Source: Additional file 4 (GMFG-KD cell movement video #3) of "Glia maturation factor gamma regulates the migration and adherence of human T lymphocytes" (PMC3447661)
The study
The authors use shRNAmir to lower glia maturation factor gamma (GMFG), a small protein of the ADF-homology family reported to interact with the Arp2/3 complex, in human T cell lines and in IL-2 dependent T cells from peripheral blood, and test what this does to cell behaviour.

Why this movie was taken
It is one of four example clips of GMFG-knockdown (GMFG-KD) primary human T lymphocytes on a fibronectin coated surface; a separate clip shows a control cell. This file has 181 frames of 72 by 76 pixels, a single small grey-scale panel that looks like transmitted light with relief-type contrast (the imaging mode is not stated for the clip). No fluorescent marker is described, and no labels, clock or scale bar are seen in the first and last frames. Frame interval, total duration and scale are not given. Whether the chemokine SDF1 (CXCL12) was added for this clip is not stated.

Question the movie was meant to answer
How does a T lymphocyte with reduced GMFG behave on fibronectin over time, in shape and in position?

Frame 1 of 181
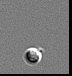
The system is a single primary human T lymphocyte with reduced GMFG, resting on fibronectin, which T cells bind mainly through the integrins α4β1 and α5β1. A crawling T cell normally polarises: Arp2/3 builds branched actin that pushes out a thin front, integrins couple that network to the substrate, and myosin II squeezes the cell body and retracts a rear uropod. GMF-family proteins are known from other work to bind Arp2/3, prune actin branches and inhibit new branching, so they help turn the front's network over. Lowering GMFG could therefore disturb how protrusions form and retract, or how adhesions are made and released; the clip tests this through the cell's shape and position.

At the start the cell is unpolarised. Its body is nearly circular, and its steep relief edges suggest a thick, rounded cell that has barely spread, with uneven texture inside that probably comes from the nucleus and organelles. No broad lamellipodium or tapered uropod is evident. The one asymmetry is a small knob at the margin, which could be a bleb, a short actin protrusion, a remnant of a tail, or an attached vesicle. One frame cannot show whether it is active, or whether the cell is firmly attached.

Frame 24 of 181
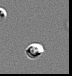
The T cell has left its rounded state and is actively remodelling its cortex, but it is not yet crawling far. Protrusion began on the side that carried the knob: a narrow spike stood there by frame 5, then lobes spread along that margin by frame 9. This makes an active protrusion the better reading of the knob, rather than an inert vesicle. By frame 13 the whole body was irregular, with points and lobes in several directions; it then drew into a lens shape and is now compact again, with angular ends.

Probably Arp2/3-driven actin pushes the lobes out while myosin II contraction pulls the body together, though pressure-driven blebs could add to them. Despite this activity, the cell has shifted only about a third of its diameter, toward the initially protruding side. It stays while other cells appear briefly nearby, which suggests some attachment to the fibronectin. Without a control here, neither the shape changes nor the small displacement can be assigned to GMFG loss.

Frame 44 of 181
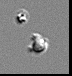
The T cell keeps breaking and rebuilding its polarity instead of holding one front. From its compact shape it stretched into an elongated body with a thin lobe at one end (frame 27), and that end broadened as the body bent (frame 31). By frame 34 a broad protruding side and a narrower opposite end looked like a front and a tail, but on a new axis. Lobes then appeared at both ends (frame 37), the cell rounded into a lens (frame 41), and it now extends at least three separate protrusions.

Actin assembly probably starts at competing sites, with contraction collapsing each attempt before adhesions can turn it into travel. At frame 41 the body lay almost where it was at frame 24; its present shift, under half a diameter, comes partly from the new lobes. Another cell has entered within a few frames, probably drifting, while this one stays, supporting attachment. Slow front turnover or poor adhesion release could fit GMFG loss, but neither is resolved here.

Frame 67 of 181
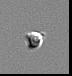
The T cell seems held by a small attachment at its margin while its body moves around that point. A small side protrusion of frame 44 shrinks to a knob (48), becomes the tip of a pointed process (52), then the end of a narrow tail (55), with the tip staying in nearly the same place. Meanwhile the body moves about three quarters of a diameter between frames 52 and 55, swinging through most of a quarter turn about the tip. It then elongates with its rear end near that spot (59) and rounds up again by frame 67. A small free body, perhaps a vesicle or cell fragment, drifts in from the tail side (59–61), meets the cell at frame 62 and travels round its margin, where it still sits at frame 67. There it mimics a knobbed process, though it may have stuck briefly.

Integrin bonds at the tip probably outlast each protrusion, so contraction pulls the body back toward them; net shift is only about a third of a diameter. Delayed adhesion release under low GMFG would fit, but adhesions are not labelled. Fluid movement could also swing a tethered cell: others pass within a few frames, on broadly the same heading as the small body.

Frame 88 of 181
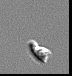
The T cell makes another attempt at travel, but its rear stays held and its body ends up pivoting around that point. The small free body peels off the margin and is carried out of view (frames 68–71), on the heading of earlier passing cells. From its rounded state the T cell sends out two diverging lobes from a shared base (71). By frame 74 one axis dominates, giving a waisted cell with a broad, probably actin-driven front and a rounded rear near the old site. That polarity does not last: the cell shortens (77) and rounds (81), leaving a process whose tip stays almost in place through frame 88. The body swings to a new side of the tip between frames 81 and 85, then stretches away from it into two points.

This strengthens the case for a persistent rear attachment, probably integrin-based, that contraction has not released. The body now sits about 0.8 of a diameter from its frame 67 position, with the tail still behind. The swing runs across the drift and slightly against it, so flow alone explains it poorly, and the new points suggest active protrusion. Impaired adhesion release after GMFG loss fits, but remains unproven without a control.

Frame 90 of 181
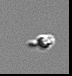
The T cell re-aims its front within two frames while its tail stays anchored, turning from a forked shape into a broad front with a narrow tail. At frame 89 the flank beside the tail bulges outward. One of the two points hardly moves and the other draws in, and by frame 90 both have merged into a rounded, broad margin facing away from the tail. Because the flanks change unequally, this turn looks more like local protrusion and retraction than a rigid swing in flow, though flow could still contribute.

The body shifts a little over half a diameter around the tail tip, which stays almost fixed. A tight neck now separates the two, resembling a uropod. Probably actin assembly on one flank outcompeted the two points, while myosin II contraction narrowed the rear without breaking its attachment. The cell can therefore still polarise and push under GMFG knockdown. Rear release remains the apparent limit, but two frames cannot show a lasting defect.

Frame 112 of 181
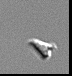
The T cell repeats its failed attempt at travel: it stretches a front away from the anchored tail, loses it, and is drawn back to the anchor. The broad front narrows into a process pointing away from the tail (frame 94), then the body rounds and veers to one flank while the tail thickens (97). By frame 99 the body has recoiled about 0.6 of a diameter onto the tail site. This runs against the heading on which other cells drift past, so active contraction, not flow, probably drives it. A short, knobbed process then sprouts from the smooth margin (100–101), and a tail reappears at almost the same spot by frame 105.

The wedge with two points at frame 112 may not be simply a self-made front. A cell drifting past at frames 110–111 meets it with a thin bridge between them, and the body shifts about half a diameter on the passer's heading in that step; a thin point persists there at frame 112. Contact or drag may have drawn that point out, while the rear held. The recoil suggests that the front gripped fibronectin less firmly than the rear, so weak front adhesion may limit travel as much as rear release. Either could follow from GMFG loss, but adhesions are unlabelled and the tail site was hidden around frame 101.

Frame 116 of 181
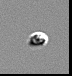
The T cell collapses a second front and draws its body back onto the rear anchor, ending up rounded and unpolarised. By frame 113 the fork has broken up: the cell shortens and broadens, and new points appear on its flank while the tail tip holds its place. By frame 114 these points have been absorbed into a rounded body with only a short, knobbed tail. At frame 115 the body covers the tail site, leaving one small point on the far side, and by frame 116 it is a smooth oval, with stronger relief that suggests a thicker cell.

The body moved roughly half a diameter toward the anchor by frame 115, as in the recoil before frame 101, then about a quarter of a diameter away again. The inward move runs against the heading of drifting cells, which strengthens the view that cortical contraction, probably myosin II driven, pulls in weakly gripping fronts before the rear yields. The cell that had just brushed this front may have provoked the collapse, so it is not a clean repeat. Whether the rear bonds persist beneath the rounded body, or have now released, cannot be seen, and the link to GMFG loss remains inference.

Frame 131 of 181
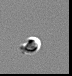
The T cell goes through another cycle of protrusion and recoil, and its rear anchor appears to outlast the rounding of frame 116. From that oval the cell elongates along one axis (frame 119), then along a nearly perpendicular one (121), and shortens again (123). By frame 126 its body carries a broad, low-relief margin, probably a thinner, spread front, though focus could contribute. Opposite that margin, a short tail has its tip close to where the body's edge covered the anchor site at frame 116.

That tip barely moves as the front splits into two diverging lobes (129), probably competing sites of Arp2/3-driven actin assembly. Within two more frames both lobes are gone and the rounded body has recoiled about 0.7 of a diameter onto the tip. Weakly held fronts collapsing under contraction still fit best. A new knobbed process now points beyond the anchor, either a fresh protrusion or a displaced tail. Net shift is only about half a diameter.

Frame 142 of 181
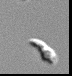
The T cell now stretches its front much farther from the rear anchor without tearing the rear free. At frame 132 a smaller cell lies against its margin for a single frame, and the body has shifted about a third of a diameter off the anchor site. By frame 133 it has a tail again, whose tip lies at what was the rounded body's edge at frame 131 and barely moves through frame 142, and a point projects toward where the visitor lay. The knobbed process of frame 131 is gone, about half a diameter from the tail tip, so it was more likely a short-lived protrusion than a displaced tail.

Around the tip the body swings to one side (135), then to the other (137), and partly recoils with two points (138). It then elongates along one axis (140) to about two resting diameters, with the body some 0.9 of a diameter from its frame 131 position. The low-relief far margin at frame 142 is probably a thin, actin-driven front. One protrusion has probably outcompeted the other, and its grip may be holding for now against contraction. Persistent rear integrin bonds would explain the long tail. Contact may have prompted the first point, and flow may help the stretch; a GMFG link remains unproven.

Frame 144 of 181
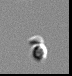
The T cell loses the far front it had at frame 142, and its contents gather into two unequal compartments joined by a tight neck. By frame 143 the long body has shortened and rounded, and the rear has swollen from a slender tail into a broad lobe. By frame 144 the thin front margin is gone. The body has folded back beside the rear lobe, shifting almost half a resting diameter, while the tail tip and neck hardly move.

The front's grip, which I suggested might be holding, was therefore brief. Probably myosin II contraction pulled it in and squeezed cytoplasm through the neck into the rear, though the lobe's lower relief could also mean it is spreading on fibronectin. The neck, now the hinge, suggests that the rear is held over a wider area than the tip alone, probably by integrins. Local contraction or fluid movement could have folded the body, and neither outcome can be tied to GMFG loss here.

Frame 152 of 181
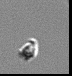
The T cell swings its body to a new side of the rear anchor, after an earlier protrusion in that direction failed. The rear lobe narrows as the body lengthens (frame 145), and by frame 147 two lobes diverge from a shared apex near the anchor. The newer one shrinks to a remnant by frame 148, so the older axis wins, and the body rounds again behind a tail (149). By frame 152 a point has formed where the lost lobe reached. The body has moved about half a diameter that way, most of it in the last frame, while the short tail's tip has shifted little.

Probably actin assembly revived on that flank while contraction drew the opposite side in. The move runs against the heading of the cells that have drifted past, so a swing in flow is unlikely to explain it. The neck of frame 144 is now bare substrate, so my suggestion of a broad rear attachment looks wrong, or that part has released: the durable grip is near the tip. Rear bonds can perhaps release locally under GMFG knockdown, though adhesions remain unlabelled.

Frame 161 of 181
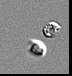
The T cell again selects a different front while its rear grip holds, turning its body to the opposite flank of the anchor. The flank point of frame 152 draws in (153), and the body edges closer to the anchor. By frame 155 it has two narrow processes on the side away from the anchor. One regrows from frame 154 near where the flank point had stood and the other is new beside it, so they look like renewed protrusion rather than trailing strands; both are gone by frame 157.

Three points then compete at frame 158. One axis wins by frame 159 and broadens into a rounded body by frame 161, with only a small tail remnant. The body ends about half a diameter away, yet the tail tip barely moves.

Branched actin probably restarts at several cortical sites, while contraction removes the losers before adhesions stabilise them. The rounded newcomer is unlikely to have triggered the turn, which was under way before it appeared and without visible contact. It crosses more than two cell diameters in one frame, so it is drifting, not crawling; the T cell's turn has the same general heading, so flow could have helped. A GMFG link remains unproven.

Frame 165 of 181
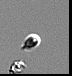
The T cell replaces the tail at its long-held rear site with one elsewhere, so that grip may have been released. It recoils into a near-circular body over the old site (frame 162), leaving no clear tail. By frame 163 a knobbed process projects from a different flank, almost a diameter from the old tip. Unlike earlier tails, this one wanders: its end shifts about half a diameter by frame 164, when the body is waisted into two compartments, and less by frame 165. The body then contracts into a teardrop with a narrow, uropod-like tail, its bulk roughly over the old site.

Contraction, probably myosin II driven, may have broken the old integrin bonds, but the body hides the site, so these processes could be new protrusions from a cell still gripping beneath. A lasting failure of rear release is now less secure. Net shift is still only about half a diameter, and the second cell now in view makes no visible contact.

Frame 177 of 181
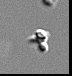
The T cell most likely never let go of its rear anchor. It rounds up again (frame 167), then throws its body about three quarters of a diameter away (169), leaving a long process whose tip barely moves through frame 177. That tip lies where the body had covered the old site at frame 165, so the release I suggested there now looks unlikely; the wandering tail, now gone, was probably a transient protrusion.

The body shortens toward the tip with small points and a knob at its far margin (171–173), bends around to one flank as a crescent (175), then splits into two thick lobes joined at a waist, with the tail between them (177). Actin-driven protrusion probably competes on both flanks while contraction pinches the middle, though pressure-driven lobes are possible. A neighbour slides in on the heading of earlier passers (169–170), then halts and holds nearly still from about frame 172. This argues against stage drift, but the neighbour has probably attached, so flow may still have helped throw the body out at frame 169. The body ends only about half a diameter from its frame 165 position; a GMFG link remains inferred.

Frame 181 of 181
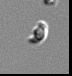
The T cell ends the clip still tethered, swapping its two lobes for one new front. The lobe on one flank shrinks to a small point within a frame (178) while the other lengthens and a low-relief corner spreads between them. By frame 179 two diverging points remain, and by frame 180 both have been absorbed into a rounded body drawn close to the anchor. A thin cap then appears on the flank of the winning lobe and broadens by frame 181, probably a fresh actin-driven front. The body follows it, about 0.4 of a diameter from its frame 177 position, over a thick tail whose tip has hardly moved. This turn runs across the heading of drifting cells, so flow is a poor explanation for it.

Protrusion and contraction therefore stay vigorous in this GMFG-knockdown cell; what repeatedly fails is turning them into lasting travel. Persistent rear integrin bonds and weakly gripping fronts both fit, perhaps through altered Arp2/3 network turnover. One cell, without labelled adhesions or a control here, cannot assign either to GMFG loss.

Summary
A T cell crawls by coupling actin-driven protrusion at its front to integrin grip on fibronectin and contraction that frees its rear. GMF-family proteins are known to prune Arp2/3-made actin branches (PMC8318000). Times are frame numbers, as no interval is given.

This GMFG-knockdown cell began round, with one marginal knob (frame 1). It then sent out lobes and points and kept changing axis (24–44). From about frame 42 its rear stayed near one site, and by frames 48–55 its body was swinging around a nearly fixed tail tip. Cycles then repeated: rival points formed, one front won, the body stretched or swung, then recoiled and rounded (67, 101, 116, 131, 162). The longest stretch (142) collapsed by frame 144. The tail site crept no more than about half a diameter between frame 52 and the end. Probably integrin bonds held there while myosin II contraction collapsed weakly gripping fronts. Passing cells touched or lay against it briefly at frames 111 and 132. At frame 181 the body lay about 1.4 diameters from its start, still tailed.

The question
In shape, this cell is highly active: it rounds, forks, forms broad fronts and tails, and re-polarises repeatedly (24, 88–90, 126–131, 142–144, 177–181). In position, it wanders locally, ending about 1.4 diameters from where it started, and from about frame 42 it mostly moves around one rear site. Protrusion works, but lasting travel does not follow.

The movie clearly answers how this one cell behaves, but only partly answers the broader question. In the authors' separate control clip, a cell that also forks and trails a tail travels about eight of its own diameters in 140 frames, while cells in the other three knockdown clips stay within about one diameter of their start. That fits reduced travel, but it is one tracked control cell, and frame interval, scale, flow and SDF1 status are not known to match. This movie cannot show that GMFG loss causes the tethering, or whether rear release, front grip or both fail.

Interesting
1. The rear returns to the same spot even after rounded bodies hide it (131–142, 162–177). A long-lived adhesion patch or a membrane tether could explain this. Dictyostelium lacking its GMF homologue also adheres more strongly, yet migrates persistently (PMC8727941), so strong grip alone need not stop travel. I am fairly sure of the fixed site, unsure of its nature. TIRF or interference reflection imaging with labelled integrin or paxillin, and acute α4β1 or α5β1 blockade, would test it.

2. Passing cells and particles all drift on broadly one heading, and from frame 42 the body lies on that side of the rear site in about nine frames of ten. Flow on a tethered cell may therefore help the outward stretches. Recoils onto the site (97–99, 112–115) run against this heading and several swings run across it (81–85, 180–181), so contraction and protrusion still act. I am moderately sure. Traction force microscopy, mild myosin II inhibition and tracking under controlled flow would separate these.

3. Two points often compete and then merge, or one wins, within one to three frames (88–90, 129–131, 177–180). Slower branch turnover might let rival fronts coexist, but the control cell forks too, so I am unsure of a GMFG link. Imaging F-actin and Arp2/3 in control, knockdown and GMFG-rescued cells, with partial Arp2/3 inhibition, would test it.

